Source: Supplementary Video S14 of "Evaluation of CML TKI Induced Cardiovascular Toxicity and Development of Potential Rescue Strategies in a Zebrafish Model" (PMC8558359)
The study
The authors treat zebrafish embryos with tyrosine kinase inhibitors used or developed for chronic myeloid leukaemia, examine morphology, blood vessels and blood circulation, and test whether co-treatment with common anti-hypertensive drugs alters the effects of the inhibitors.

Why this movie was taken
It is one of a set of live videos, one per anti-hypertensive drug, used to examine circulation in co-treated embryos. The printed label reads "Ponatinib (3 µM) + Metolazone (30 µM)"; ponatinib is the kinase inhibitor and metolazone is a diuretic. Both drugs were given together at 2 days post fertilization and embryos were examined at 4 days. The study uses the Tg(kdrl:EGFP) line (GFP in endothelial cells), but this appears to be a single transmitted-light view of part of the embryo's trunk, with no fluorescence shown. Live videos were taken with a Zeiss Axio Zoom V16 stereo microscope. Frame interval, playback speed and scale are not stated, and no clock or scale bar is seen in the frames supplied.

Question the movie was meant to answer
What is the state of blood circulation in the trunk of an embryo given both drugs?

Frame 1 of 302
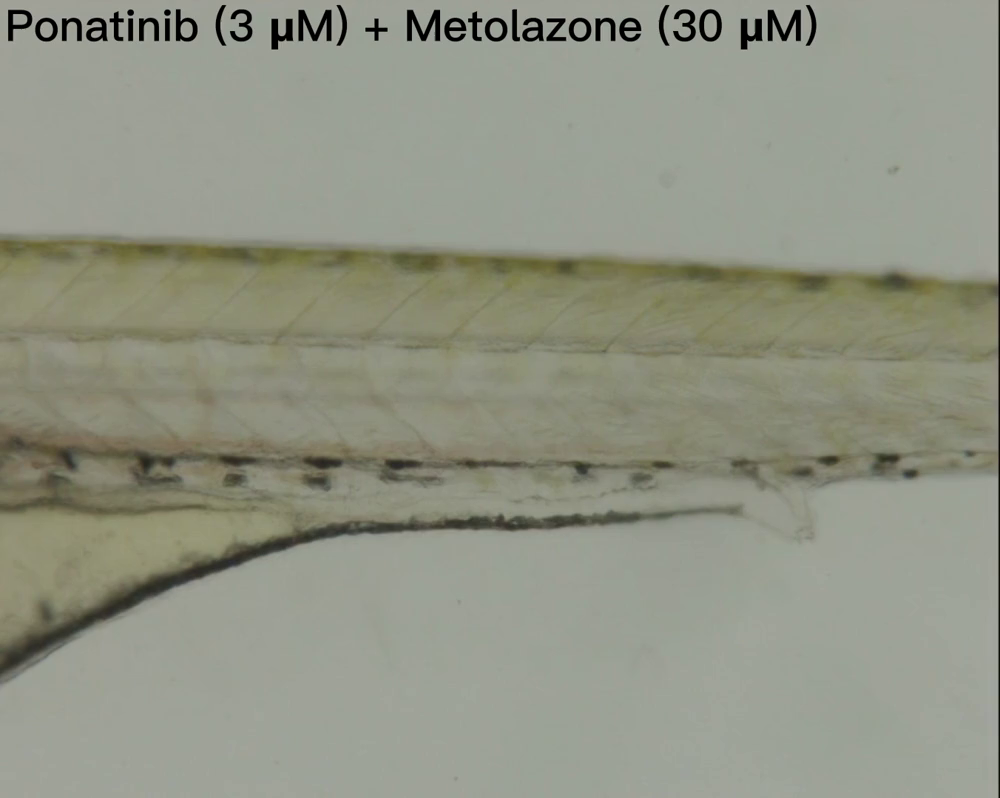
The trunk of a 4-day zebrafish embryo carries blood in a simple loop. The heart, out of view toward the head, pumps blood tailward through the dorsal aorta directly beneath the notochord. Some of it rises through intersegmental vessels, and blood returns headward in the posterior cardinal vein, which lies lower, just above the row of ventral melanophores. Nucleated red cells, visible through their haemoglobin, act as natural flow tracers. Ponatinib inhibits BCR-ABL but also VEGF receptors, and in other zebrafish work it slowed blood and at higher dose stopped it (PMC9570146). Metolazone blocks sodium-chloride reabsorption in the kidney, so the test is whether blood still moves when both drugs are present.

The trunk is structurally intact here: its axis is straight, muscle segments are regular, the notochord is continuous, and the gut reaches the vent behind the tapering yolk. A haemoglobin-like tint runs as a band just above the ventral melanophores, in the cardinal vein's position, strongest toward the head and fading toward the vent. The aorta's path is barely tinted, and only toward the head. One intersegmental track joins the vein above the yolk's tapering end. Red cells therefore lie mainly on the venous side, which is what weak pumping would leave. Retained blood can tint a vessel without flowing, so displacement of cells in later frames must separate circulation from stasis.

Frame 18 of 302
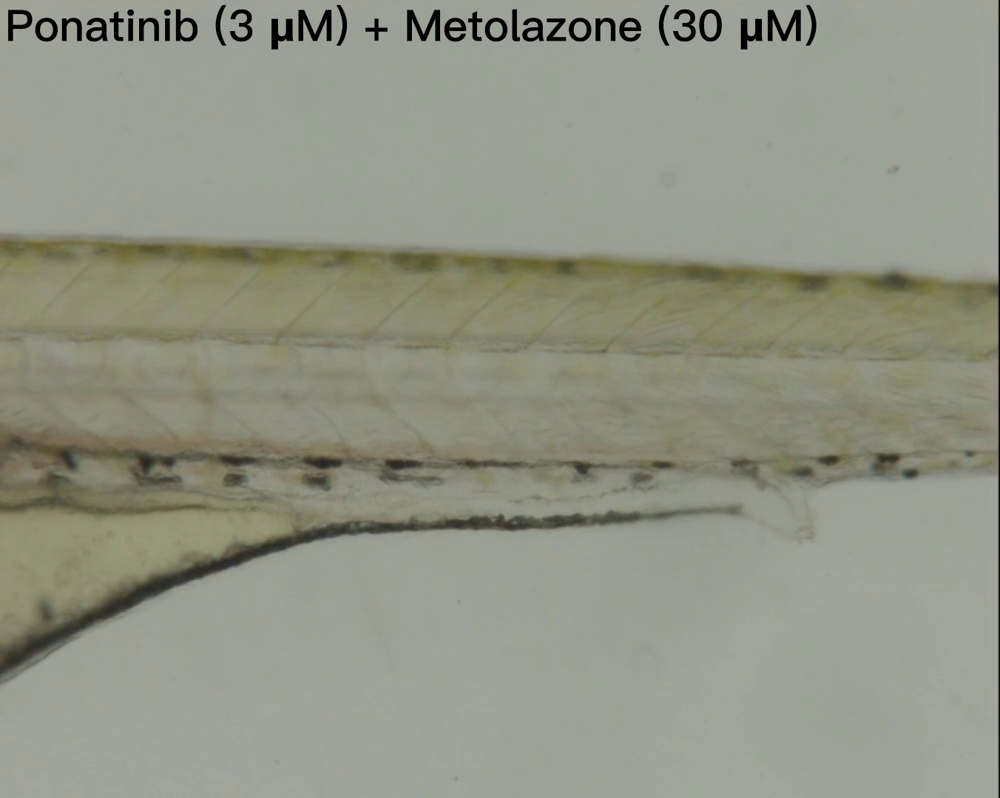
The red cells in the cardinal vein do not move resolvably in this interval. The haemoglobin tint stays in its band above the ventral melanophores, in uneven darker and paler patches, and in the intersegmental track that joins it. Nothing advances along the aorta's path under the notochord either.

This already sets the embryo apart from good flow. In the same study's vehicle-treated embryo, blood in this vein streams headward and its pattern changes within a few frames. Here patches keep their identity across the whole interval, so the column is either stalled or moving too slowly to displace a patch in so few frames, as expected if ponatinib has weakened the heart or blocked vessels. The trunk muscle makes no visible twitch and the gut no clear peristaltic wave, so body movement is not hiding a strong flow signal.

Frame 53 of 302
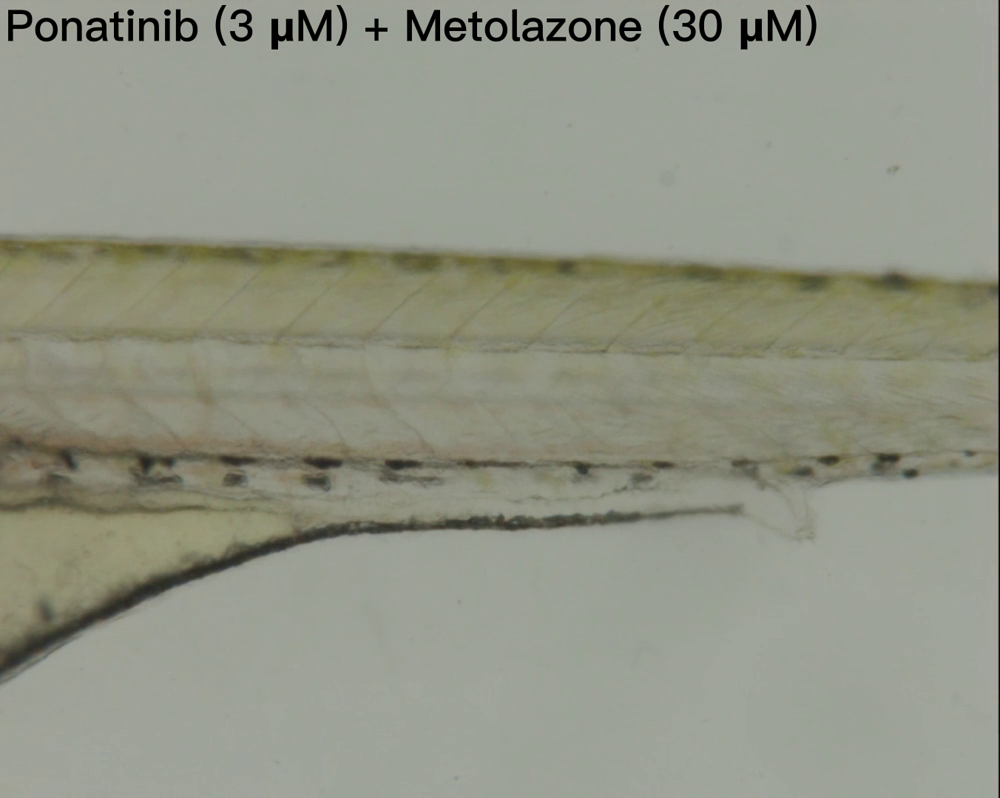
The blood in the headward stretch of the cardinal vein is creeping, extremely slowly, toward the head. Separate darker clumps of red cells in the band above the ventral melanophores shift together by roughly one-twelfth of a muscle segment, while the muscle and its segment boundaries stay fixed. Headward is the normal direction for this vein, so a weak pressure gradient probably still drains it.

The rate is far below healthy flow. In the same study's vehicle-treated embryo, venous blood passes a whole segment within about ten frames if the filming rate was the same. No movement can be seen in the aorta's path beneath the notochord or in the intersegmental track above the yolk's tapering end, whose faint tint keeps its place. The vein is tinted most toward the head and fades toward the vent. Ponatinib could produce such sluggishness by reducing cardiac output or obstructing vessels; the trunk alone does not show which.

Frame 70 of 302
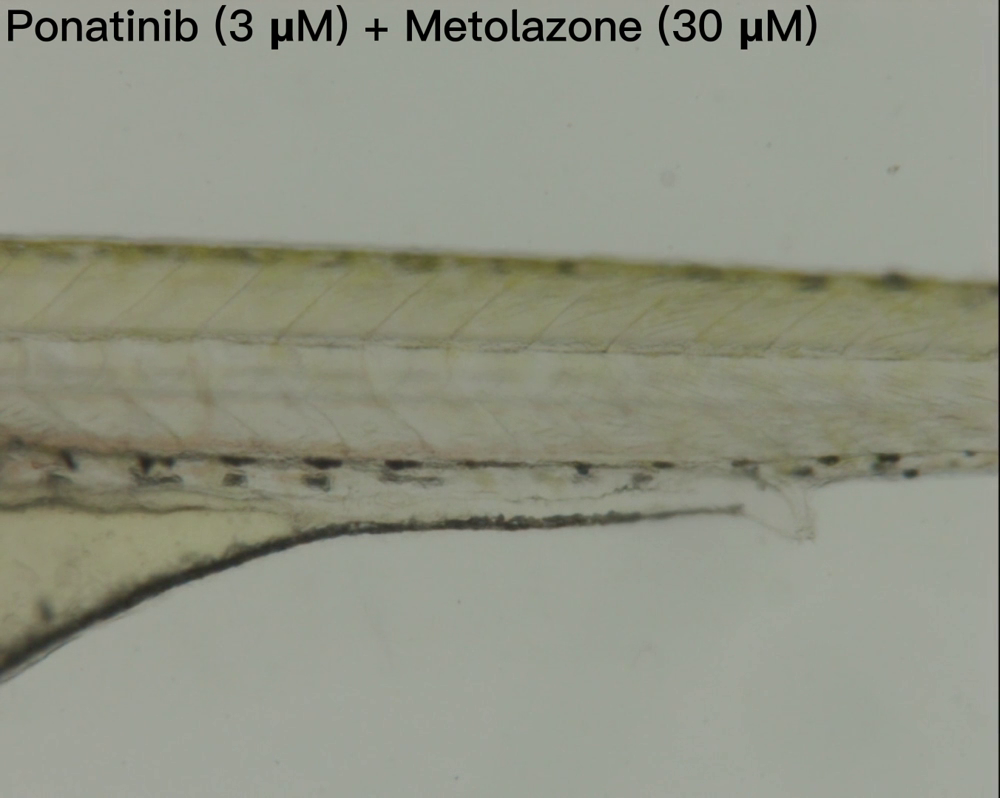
The red-cell clumps in the headward cardinal vein continue to creep toward the head, by only about one-thirtieth of a segment in this short interval. They keep their spacing and order, so the cells move as a nearly rigid, packed column rather than as a free stream of separate cells.

No heartbeat-like pulse is visible. The creep is smooth, and neither the aorta's path nor the tissue around it shows clear rhythmic displacement, although pulsation this far from the heart may be too small to see. Healthy aortic flow is strongly pulsed and venous flow more even, so a pulse-free creep in the vein alone would suit a feeble heart or an upstream block. The intersegmental track above the yolk's tapering end stays tinted and still. Metolazone has therefore not kept venous return brisk in this embryo.

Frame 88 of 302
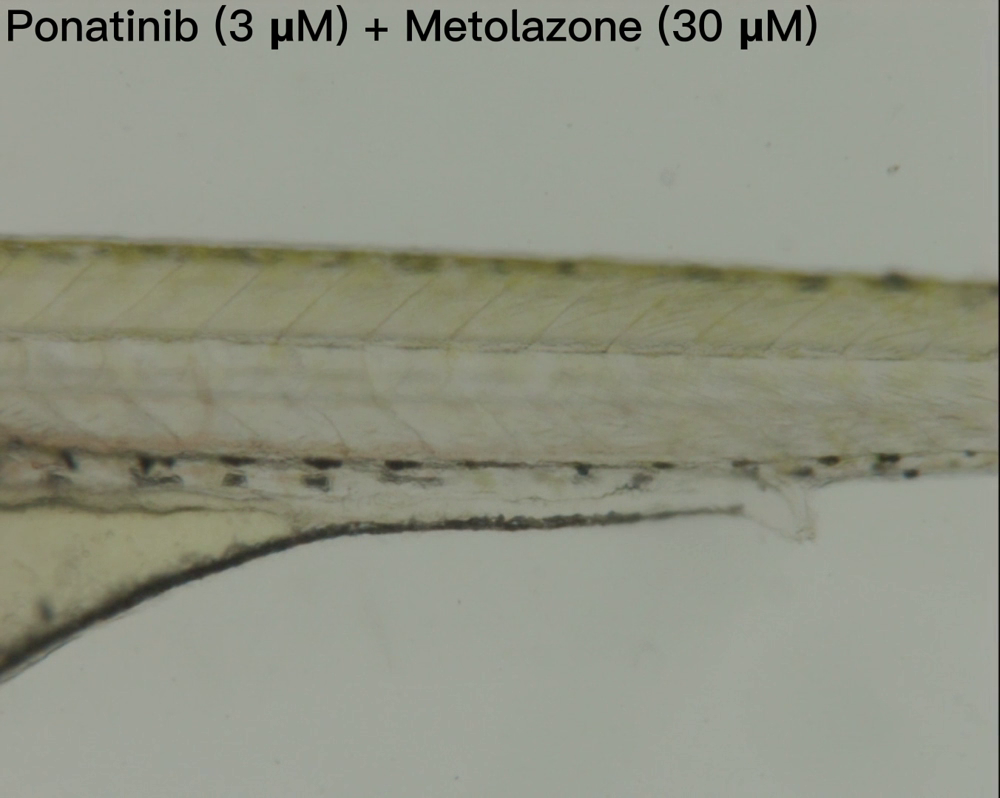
Venous blood goes on creeping headward at the same very slow rate, about one-thirtieth of a segment, in the stretch of cardinal vein toward the head. The intersegmental track above the yolk's tapering end does not take part: its tint varies only within flicker, and no cell rises or falls along it. Near the vent, a pigment-edged fold in the gut wall deepens, the first clear sign of slow gut movement; it lies apart from the vein and cannot account for the creep.

The stationary track fits the treatment timing. In normal embryos, intersegmental vessels sprout during the second day and many are already open by 2 days, when these drugs were added. Ponatinib's block of VEGF receptors would therefore act mainly on vessel maintenance and later remodelling, so a vessel could still be present and hold blood even if flow had nearly failed. A retained vessel thus cannot be read as rescue by metolazone.

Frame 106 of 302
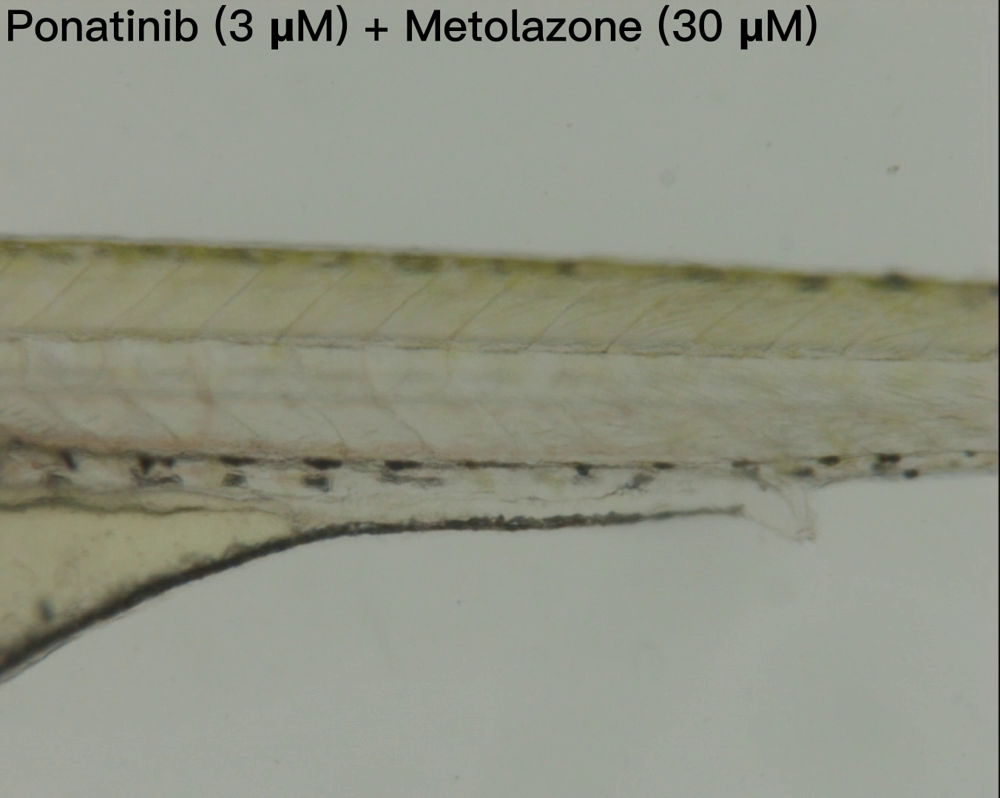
The headward cardinal vein keeps its slow creep, with clumps advancing toward the head by a few hundredths of a segment at most. The aorta's path and the intersegmental track above the yolk's tapering end show no followable cell. The track's tint is unchanged, so blood is not visibly draining out of it.

The muscle stays clear and regularly segmented, with no visible opacity or swelling, so the tissue looks healthy despite nearly stagnant blood. That is not a contradiction, because zebrafish this young get enough oxygen by diffusion through the skin to survive for days without circulation (survival: PMC7554775). Ponatinib could therefore have brought the blood almost to a halt without yet damaging the trunk, and intact muscle cannot be taken as a sign that metolazone preserved flow.

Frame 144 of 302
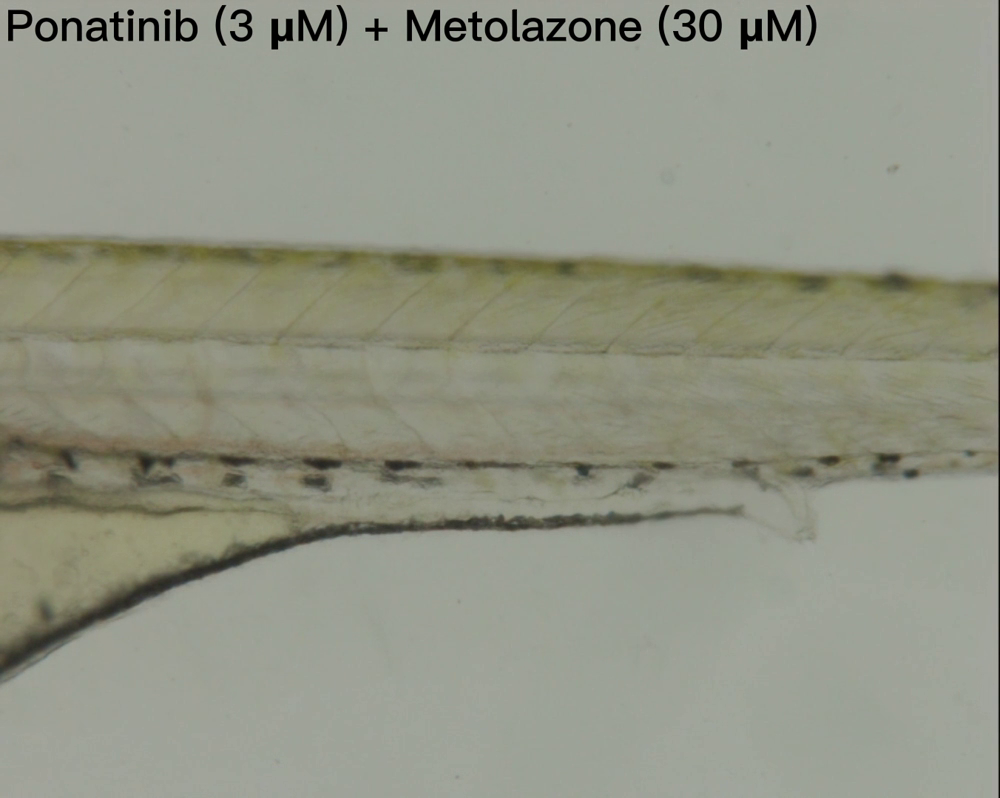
Clumps of red cells in the headward cardinal vein advance about one-twentieth of a segment toward the head, while the track above the yolk's tapering end and the aorta's path show no movement. The vein is thus neither fully stagnant nor carrying a fast, blurred stream: its cells can be followed individually as clumps, and they creep.

Fluid balance gives a separate clue about the drugs. Freshwater larvae constantly gain water, which the pronephros must excrete, and heart failure or leaky vessels often cause oedema; ponatinib caused cardiac oedema and backflow of blood in other zebrafish work (PMC9570146). Here the tissue around the visible yolk and gut keeps its contour without obvious fluid swelling, so severe oedema is not apparent in this region. The pericardium is out of view, however, so the heart cannot be judged and the dry contour cannot be credited to metolazone.

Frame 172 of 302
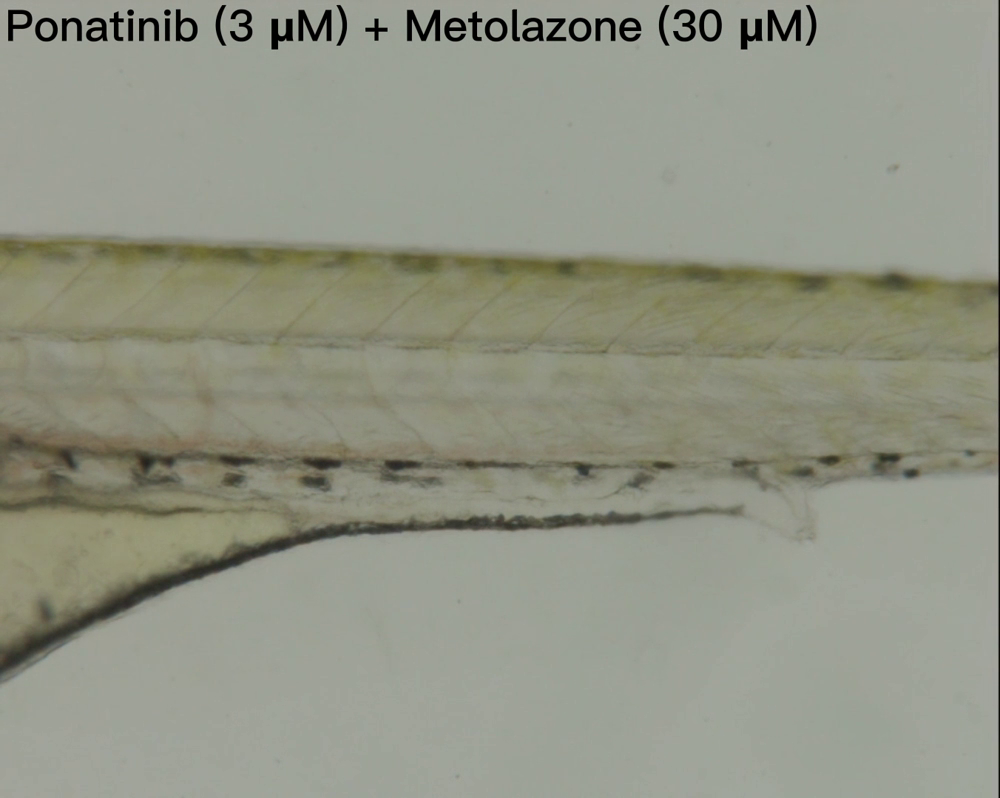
Venous blood creeps a further one-twentieth of a segment or so toward the head. The clumps keep their order, and the farthest tailward of those clearly moving lies close to where the intersegmental track above the yolk's tapering end meets the vein. Tailward of that junction the vein is still faintly tinted, but its pattern stays nearly still.

The venous side is where flow is easiest to judge, because blood there normally moves more slowly and evenly than in the aorta. The movement found is directional but tiny, which fits weak return to the heart. Faint haemoglobin-like patches also lie lower, in the gaps between the ventral melanophores toward the head. They stay put, and probably belong to small vessels along the gut rather than to the cardinal vein, so they may hold stranded cells. Metolazone has not given this embryo brisk venous flow.

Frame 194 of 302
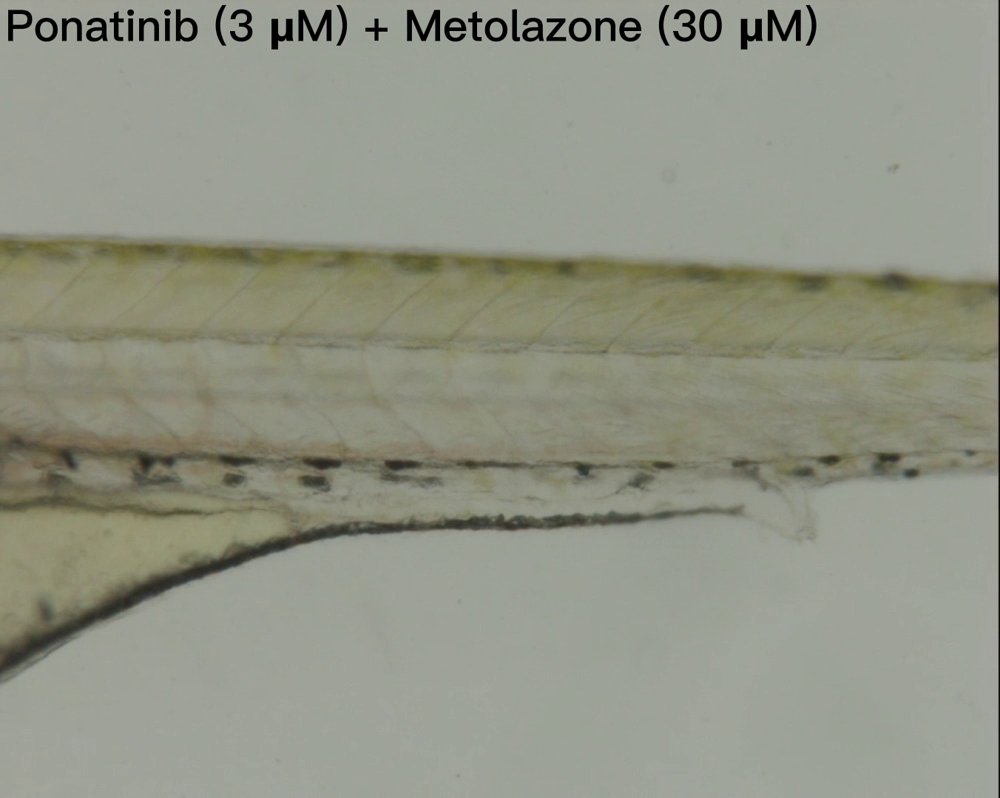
The gut makes the most visible movement now: its lower wall begins to bulge into the yolk near the yolk's tapering end. The cardinal vein above continues only its slow headward creep, with clumps shifting a few hundredths of a segment at most. The intersegmental track keeps its tint within flicker, and no cell moves along it or along the aorta's path.

The two movements are separate. Gut smooth muscle can contract on its own and does not need blood flow from moment to moment, so a moving gut says the embryo is alive without saying that it is perfused. The creep might be helped by such tissue movement, but it was already under way before this bulge and in the same direction, so residual pressure toward the heart is the simpler guess. The vessels still hold open lumens wide enough for cells, so complete collapse under ponatinib is unlikely in this region.

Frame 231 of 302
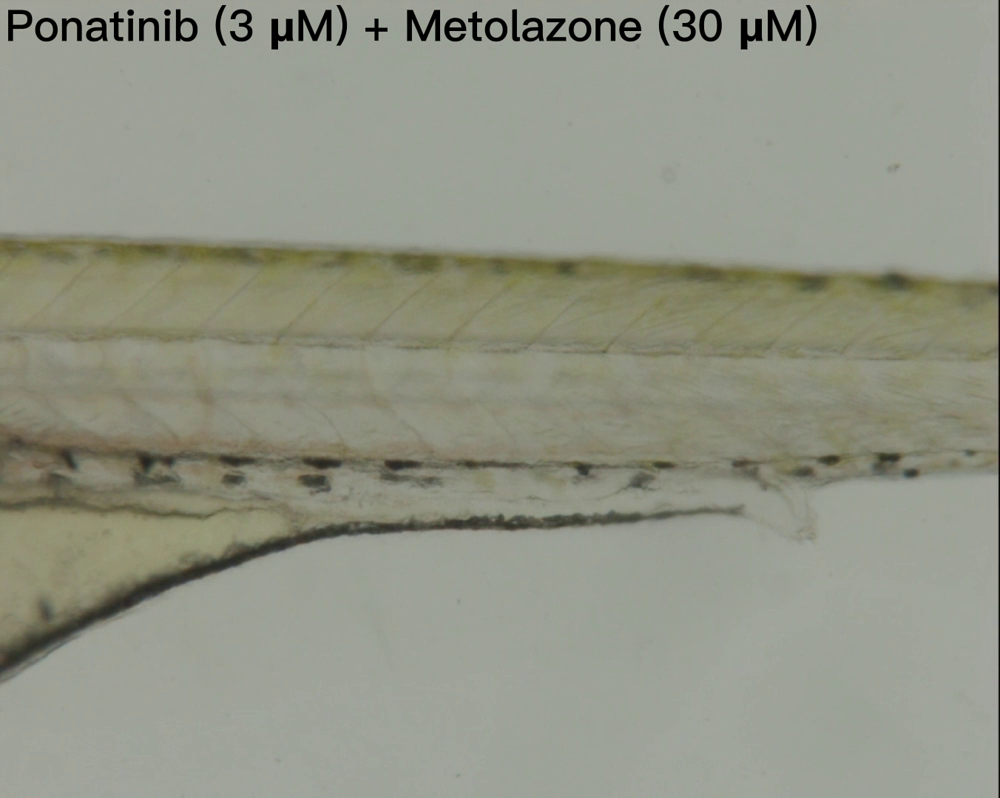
Clumps in the headward cardinal vein creep about one-tenth of a segment toward the head, still smoothly and without reversal. The gut wall continues to bulge slowly into the yolk near its tapering end, a slow contraction or shift of contents. The intersegmental track is as strongly tinted as before, so red cells are not visibly draining from it.

The pattern of blood bears on one possible ponatinib effect. In patients the drug is linked to arterial occlusion, and a complete plug in the aorta could leave red cells packed on its heart side. Here the aorta's path holds little tint, with no packed column ending at an abrupt edge, while the vein holds most of the blood. That favours poor delivery into the arterial tree, with cells left on the venous side, over a plug within this stretch. Other zebrafish work found slowed and stopped flow under ponatinib without clots (PMC9570146). A weak heart is therefore a reasonable guess, though it is out of view.

